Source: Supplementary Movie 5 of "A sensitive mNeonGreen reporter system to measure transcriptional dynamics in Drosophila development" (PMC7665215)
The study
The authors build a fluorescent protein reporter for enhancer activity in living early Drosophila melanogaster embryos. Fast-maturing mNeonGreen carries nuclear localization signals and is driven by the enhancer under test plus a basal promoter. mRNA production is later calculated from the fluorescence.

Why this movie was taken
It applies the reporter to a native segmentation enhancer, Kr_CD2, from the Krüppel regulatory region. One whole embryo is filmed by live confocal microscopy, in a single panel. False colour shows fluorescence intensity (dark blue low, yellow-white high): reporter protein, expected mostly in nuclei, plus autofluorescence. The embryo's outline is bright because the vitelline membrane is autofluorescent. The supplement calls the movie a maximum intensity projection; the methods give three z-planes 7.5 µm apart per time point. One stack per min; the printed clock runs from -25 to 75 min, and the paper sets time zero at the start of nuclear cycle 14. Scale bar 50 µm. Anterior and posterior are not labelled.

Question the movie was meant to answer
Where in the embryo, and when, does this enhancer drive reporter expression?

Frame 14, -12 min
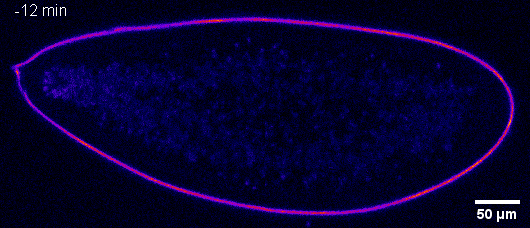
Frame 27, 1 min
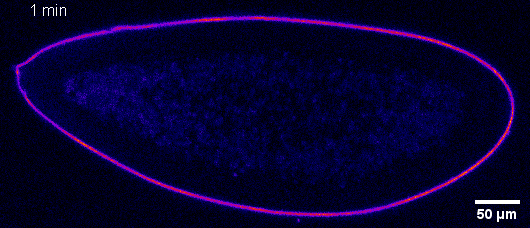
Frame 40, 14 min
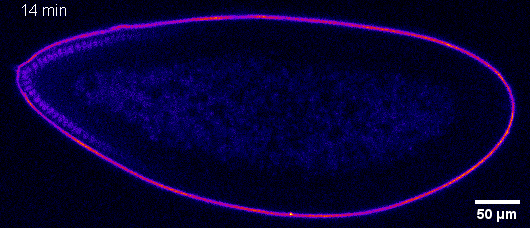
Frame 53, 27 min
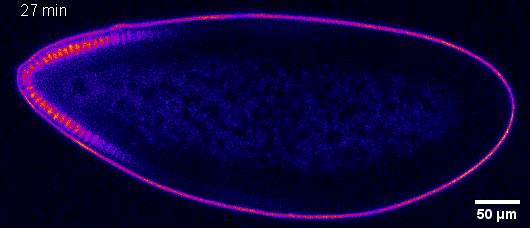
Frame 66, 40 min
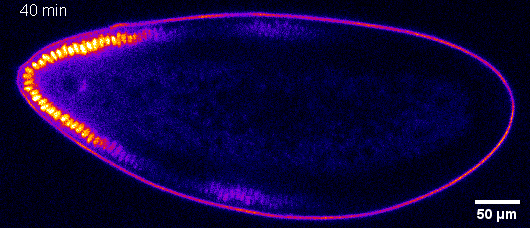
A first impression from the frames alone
A fragment named for the central Krüppel domain drives an anterior cap first and more strongly, with the central band detectable over 20 min later. Seen: cap nuclei are visible from about 2-3 min and strong by 27 min, while the band is only a trace at 22-24 min and nuclear by 31-33 min. Known: native Krüppel is mainly a central gap domain. Inference: outside its locus, the fragment may read an anterior activator such as Bicoid before repressors or the second central enhancer shape the output. Alternatively, anterior competence could come from the basal promoter or the insertion site. Both domains use the same reporter, so maturation time alone cannot explain the lag unless the band's production is also much weaker.

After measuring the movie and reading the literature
Gene switch lights head before middle, already reported
A piece of fly DNA that drives a central belt of the Krüppel gene also lights up the embryo's front end, about 20 minutes earlier and at first more strongly, which the authors already plotted and described.

The Krüppel gene is best known for a belt across the middle of the fly embryo. In this movie a fragment of its control DNA, Kr_CD2, lights the front first and the belt later. What is missing comes first: there is no mutant, activator-dosage test, enhancerless line or nascent-RNA movie of this fragment, so the cause is untested, and there is only one Kr_CD2 movie.

The order itself is secure. In this embryo, 20 of 20 anterior bins start before 14 of 14 central bins, at -1 to 7 versus 23 to 29 min. The cap leads by 22-24 min at every brightness level from 2 to 32 units. The belt is weaker, so part of that gap could be detection. It is not all of it: a shrunken cap curve predicts 3.7 units at 15 min where the belt reads 0.0 with noise of 0.18, and each flank alone agrees. Reconstructing mRNA with the paper's equations still leaves a lag of 15-21 min. 'Over 20 minutes' is therefore right for what the eye sees and borderline for transcription.

'More strongly' needs a time limit. At 40 min, 18 of 20 cap bins outshine the brightest belt bin on their flank; two rear bins below do not. The ratio falls from 40 at 20 min to 3.5 at 45 min, and by 65 min the lower belt is brighter than the lower cap, although tissue movement and saturation complicate that stage.

On cause, the promoter or landing site is unlikely: the weak Bcd3 enhancer, on the same promoter and site, reaches about 7 units against 139. The movies are not cross-calibrated, but Bcd3's membrane displays about twice as bright, which makes that bound cautious. Early Bicoid and/or Hunchback input is plausible because the hb_ant cap runs a similar course and a combined Kr_CD2_AD1 module is catalogued. Against Bicoid specifically, another group assigns Hunchback and Stat92E to the proximal Krüppel enhancer and Bicoid to the distal one. Native repression is untested.

Nothing is new. The source paper states that anterior expression begins before cycle 14 and the stripe much later, plots both in Fig. 3g, shows the same in three of three embryos (Supplementary Fig. 12) and suggests activator timing. A reversed order relative to the native gene remains an unchecked lead.

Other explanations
(1) Promoter or attP2 site makes the cap (about 4%). The direct test, an enhancerless line, does not exist here. Against: Methods put every reporter on the same DSCP promoter, spacer and attP2, and Bcd3 there reaches about 7 units at 40 min (referenced to 70-90% AP) versus 139. Limit: movies are not cross-calibrated; the Bcd3 membrane displays about twice as bright as in Kr_CD2 (160-206 vs 91), so its display is probably scaled up, which makes the bound cautious but not exact. The paper's own ratio, hb_ant about 30 times Bcd3, agrees in order.
(2) Same start, weaker band below detection (about 4%). For: the band is weaker, and part of the visible lag is detection. Against: failed scaling test on both flanks and reconstructed mRNA.
(3) Focus, autofluorescence or display artefact (under 2%). Against: nuclear signal, both flanks, flat posterior, flat wild-type control. No drift correction was needed or made.
(4) Reporter made before cycle 14 gives the cap a head start: true as a part. The cap's first 2-5% of mRNA precedes or surrounds t=0 and production peaks at about 18-23 min, so it is not the whole cap; this is an aspect of early onset rather than an alternative.

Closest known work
Nearest: PMC7665215 (source, opened). Same enhancer, order, relative strength and activator-timing suggestion, in three embryos. Left as mine: only the bin counts, the scaling test and the Bcd3 bound, which are checks, not new biology.
PMC7556877 (opened, passages): live MS2 of the proximal and distal Kr enhancers; proximal starts later at 50 and 60% egg length. Same late central onset if proximal is CD2; no anterior cap comparison in passages read.
PMC514885 (opened, passages): lists Kr_CD2 and Kr_CD2_AD1, Kr sites and weaker output than CD1; no timing in passages read.
PMC2923081 and PMC3426564 (opened by keyword): nothing relevant found.
Hoch 1990, Segal 2008, El-Sherif and Levine 2016, Scholes 2019: named in the source's review file or in opened papers; not found in the open set and not opened.

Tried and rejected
Masks: the first cut off the dorsal side; the second worked for Kr but crashed on hb_ant; the convex-hull ring was used for all movies. Amplitude-only explanation: rejected by scaling and mRNA reconstruction. Promoter or site: bounded through Bcd3, whose falling background needed a posterior reference. My earlier wording of a 13-17 min 'amplitude-free' lag was from fluorescence; reconstruction gives 15-21 min. My earlier 70% for Bicoid/Hunchback was lowered because Bicoid is assigned to the other Kr enhancer. Forward drift of the band peak (49 to 45-47%) was weak and differed between flanks, so no claim. Ten searches; original CD2 papers not found.

